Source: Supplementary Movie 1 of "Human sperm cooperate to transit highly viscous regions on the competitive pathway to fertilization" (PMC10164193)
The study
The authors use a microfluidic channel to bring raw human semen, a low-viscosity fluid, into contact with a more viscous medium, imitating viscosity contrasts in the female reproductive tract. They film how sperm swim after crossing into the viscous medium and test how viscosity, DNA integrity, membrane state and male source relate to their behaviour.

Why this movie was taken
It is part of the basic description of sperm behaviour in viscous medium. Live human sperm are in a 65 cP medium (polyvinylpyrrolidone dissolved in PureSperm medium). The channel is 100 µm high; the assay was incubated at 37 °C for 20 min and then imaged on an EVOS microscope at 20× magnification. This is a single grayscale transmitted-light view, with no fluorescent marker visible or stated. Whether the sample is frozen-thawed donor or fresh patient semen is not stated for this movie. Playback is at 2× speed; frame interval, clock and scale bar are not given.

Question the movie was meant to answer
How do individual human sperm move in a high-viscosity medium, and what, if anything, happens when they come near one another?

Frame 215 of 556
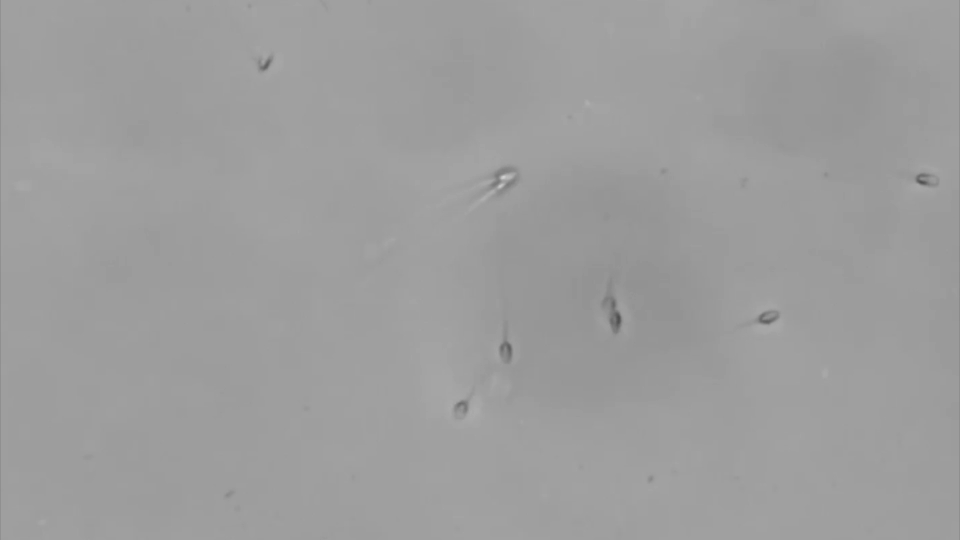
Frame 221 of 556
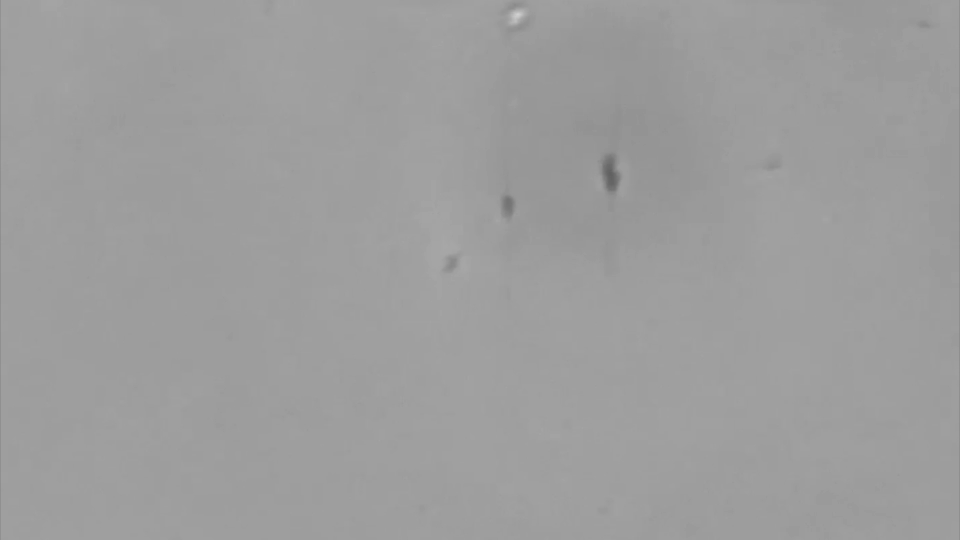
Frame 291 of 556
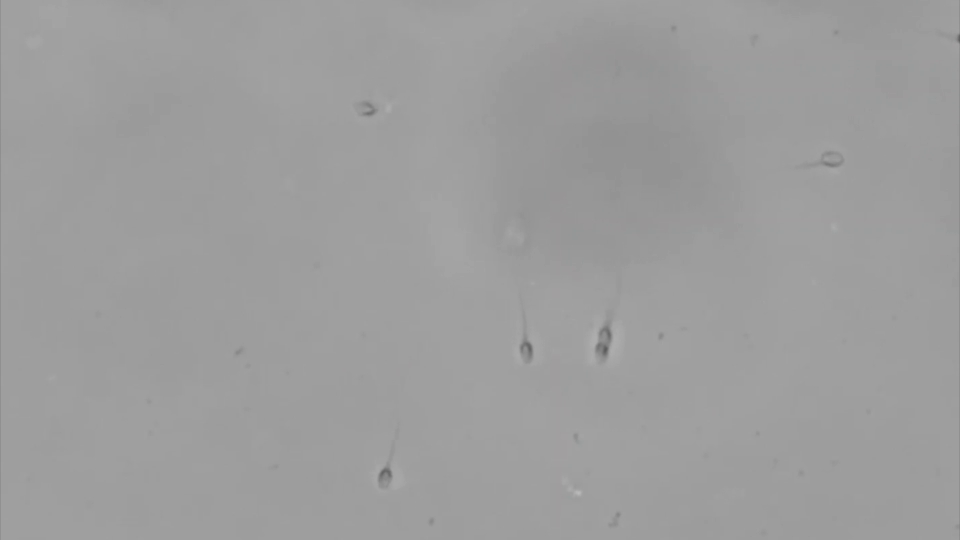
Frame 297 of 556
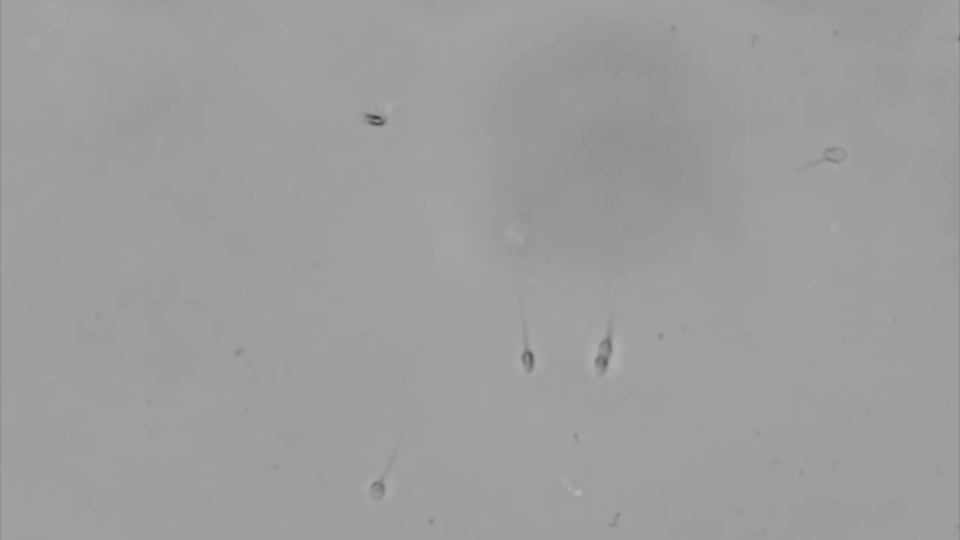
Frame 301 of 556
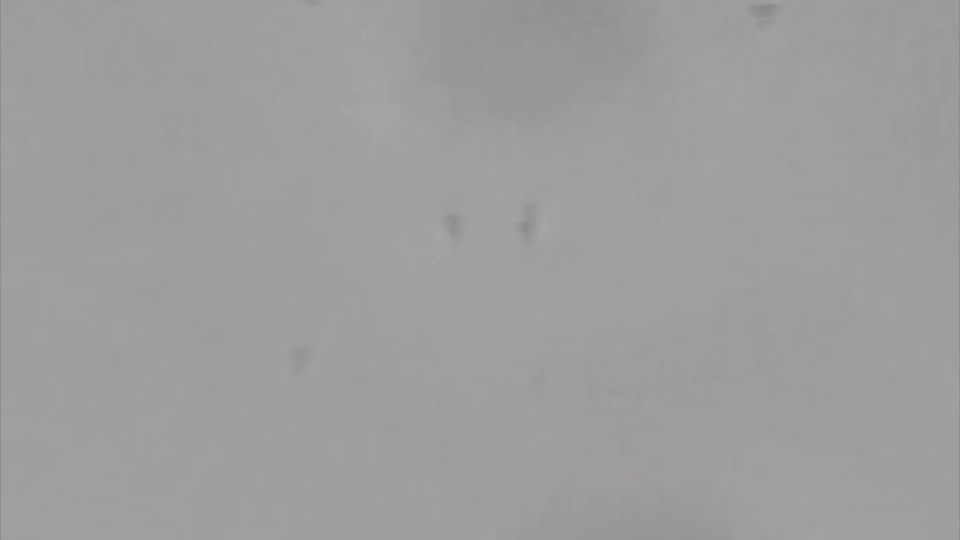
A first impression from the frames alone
The second pair appears to roll as one joined body, with the leading head swapping sides each half turn. Seen: both heads darken together repeatedly, with the leader on opposite sides of its partner in successive dark phases (190-270 and about 384-555). A lone neighbour keeps its own rhythm. A joined, laterally offset object turned half a revolution would look like this. Inference: the bond transmits rotation, which would require the two flagella to turn the heads in the same sense.

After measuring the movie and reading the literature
Two joined human sperm roll as one body
In one pair of human sperm stuck together at the head in thick fluid, both heads turn edge-on at the same moments, the front cell then appears on alternate sides of its partner (12 of 12 times), and both stop and restart turning together, while two single neighbours keep their own rhythm.

Some needed tests could not be run. A single focal plane gives neither roll angle nor direction, the tails are unresolved, and a before-and-after test at docking in the movie's first pair was not clean (correlation 0.70 before, 0.87 after). The claim is therefore about one pair.

In that pair the first reader's observation holds. Both heads darken together when they turn edge-on, and in 12 of 12 fully tracked dark phases the leader lies alternately right and left of its partner. Leader and trailer darkness correlate at 0.89 with zero lag; shifted traces reach at most 0.36. The agreement is not spill between touching heads: using only the half of each head facing away from its partner gives 0.893 against a shifted maximum of 0.309. Two lone neighbours are only weakly correlated with the pair. The highest value, trailer against L1, is 0.29, slightly above the usual chance level, so I do not call it zero. When L1 passed at touching distance it was dark while the pair was pale.

The reader missed that turning stops from about 273 to 380. Both heads hold one flat view, swimming speed stays the same, and both neighbours keep cycling. Then both heads restart, on the expected side. This happened once.

The best explanation is two heads fixed with an offset across their thin axis, turning as one body (about 90%). Full rolling is favoured over rocking (about 80%). Two of four local features separate the alternate flat views (p 0.009 and 0.03), but the whole-image comparison did not, so published one-way rolling of single human sperm (PMC10729817) carries much of the weight. That paper also makes the reader's pairing rule unnecessary. Transmission of torque, the driving cell and the cause of the arrest are untested. Non-rolling planar swimming is already known in single cells.

Joint turning was seen by eye in one group in each of 3 of 4 other movies (SM2, SM3, SM9); SM8 was not scored. The side swap was counted only here and is absent in the first pair of this movie, so it depends on how heads are joined.

The authors already state that groups roll and that members of one group share rolling frequency about the contact point. Figs 1-4 and the supplement plot no rolling. What is left is a measurement of a stated behaviour, plus one shared stop and restart that needs repeating.

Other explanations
(1) Independent rollers coinciding by chance: about 3%. Against: zero lag over 12 phases, shared arrest, shift maximum 0.31-0.36 against 0.89. (2) Hydrodynamic locking without attachment: about 7%. Against: L1 came alongside at 393-397, was dark while the pair was pale, and left. For: only 1 passer-by, and the weak trailer-L1 correlation of 0.29 is not zero. (3) Back-and-forth rocking reaching edge-on at both ends: about 20%. For: whole-image flat views are not separable. Against: two of four local features separate them. (4) One active cell turning a passive partner: compatible with everything seen; not separable because tails are unresolved. This bears on cause, not on joint rolling. (5) Signal spill between adjacent heads: tested and rejected for the pair. It may explain part of r 0.70 before docking in the first pair, which was not retested. (6) Focus, stage motion or repeated frames: neighbours would share them and roll on through the arrest. (7) In-plane yaw alone: does not account for both heads narrowing and darkening at the side extremes.

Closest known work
Nearest: PMC10164193 (source, opened): groups keep rolling; members share near identical rolling frequency about the contact point (said of SM8). Left as new here: the phase measurement, 12 of 12 side alternation in one pair, and one joint arrest and restart in 65 cP. PMC10729817 (opened): all rotating single human sperm turn counterclockwise seen from head to tail; 36% do not rotate in non-capacitating viscous medium; 2D imaging cannot give direction. Single cells, not pairs. PMC4667638 (opened): intermittent planar 'slither' swimming near walls without head rotation, in human sperm above 20 mPa.s; its duration of about 1 s is given for bull sperm. Single cells. PMC4123693 (opened passages): planar model of deer mouse aggregates; returned passages do not treat rolling. PMC7463926 (opened passages): bovine agglutination; no roll measurement in returned passages. Abstracts only: PMC4354980 (episodic rolling, mouse), PMC6023239 (alternating roll chirality, mouse). The source cites work in which attachment prevents rolling in mouse sperm; that work was not opened.

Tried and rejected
Results against or neutral: whole-image flat-view test inconclusive; two of four local flat-view features show no difference and early events overlap, with the arrest view ambiguous (core difference 9.7 like the right-to-left class, sharpness 1.13 between classes); before-docking correlation in the first pair already 0.70; first pair shows no side swap; trailer-L1 correlation 0.29 above its 95% shift level; within the arrest the two heads still correlate only 0.59, at tiny amplitude. Rejected: spill between heads, focus/stage/repeats. Could not be run: roll angle, roll sense, rate in Hz, tail contributions.

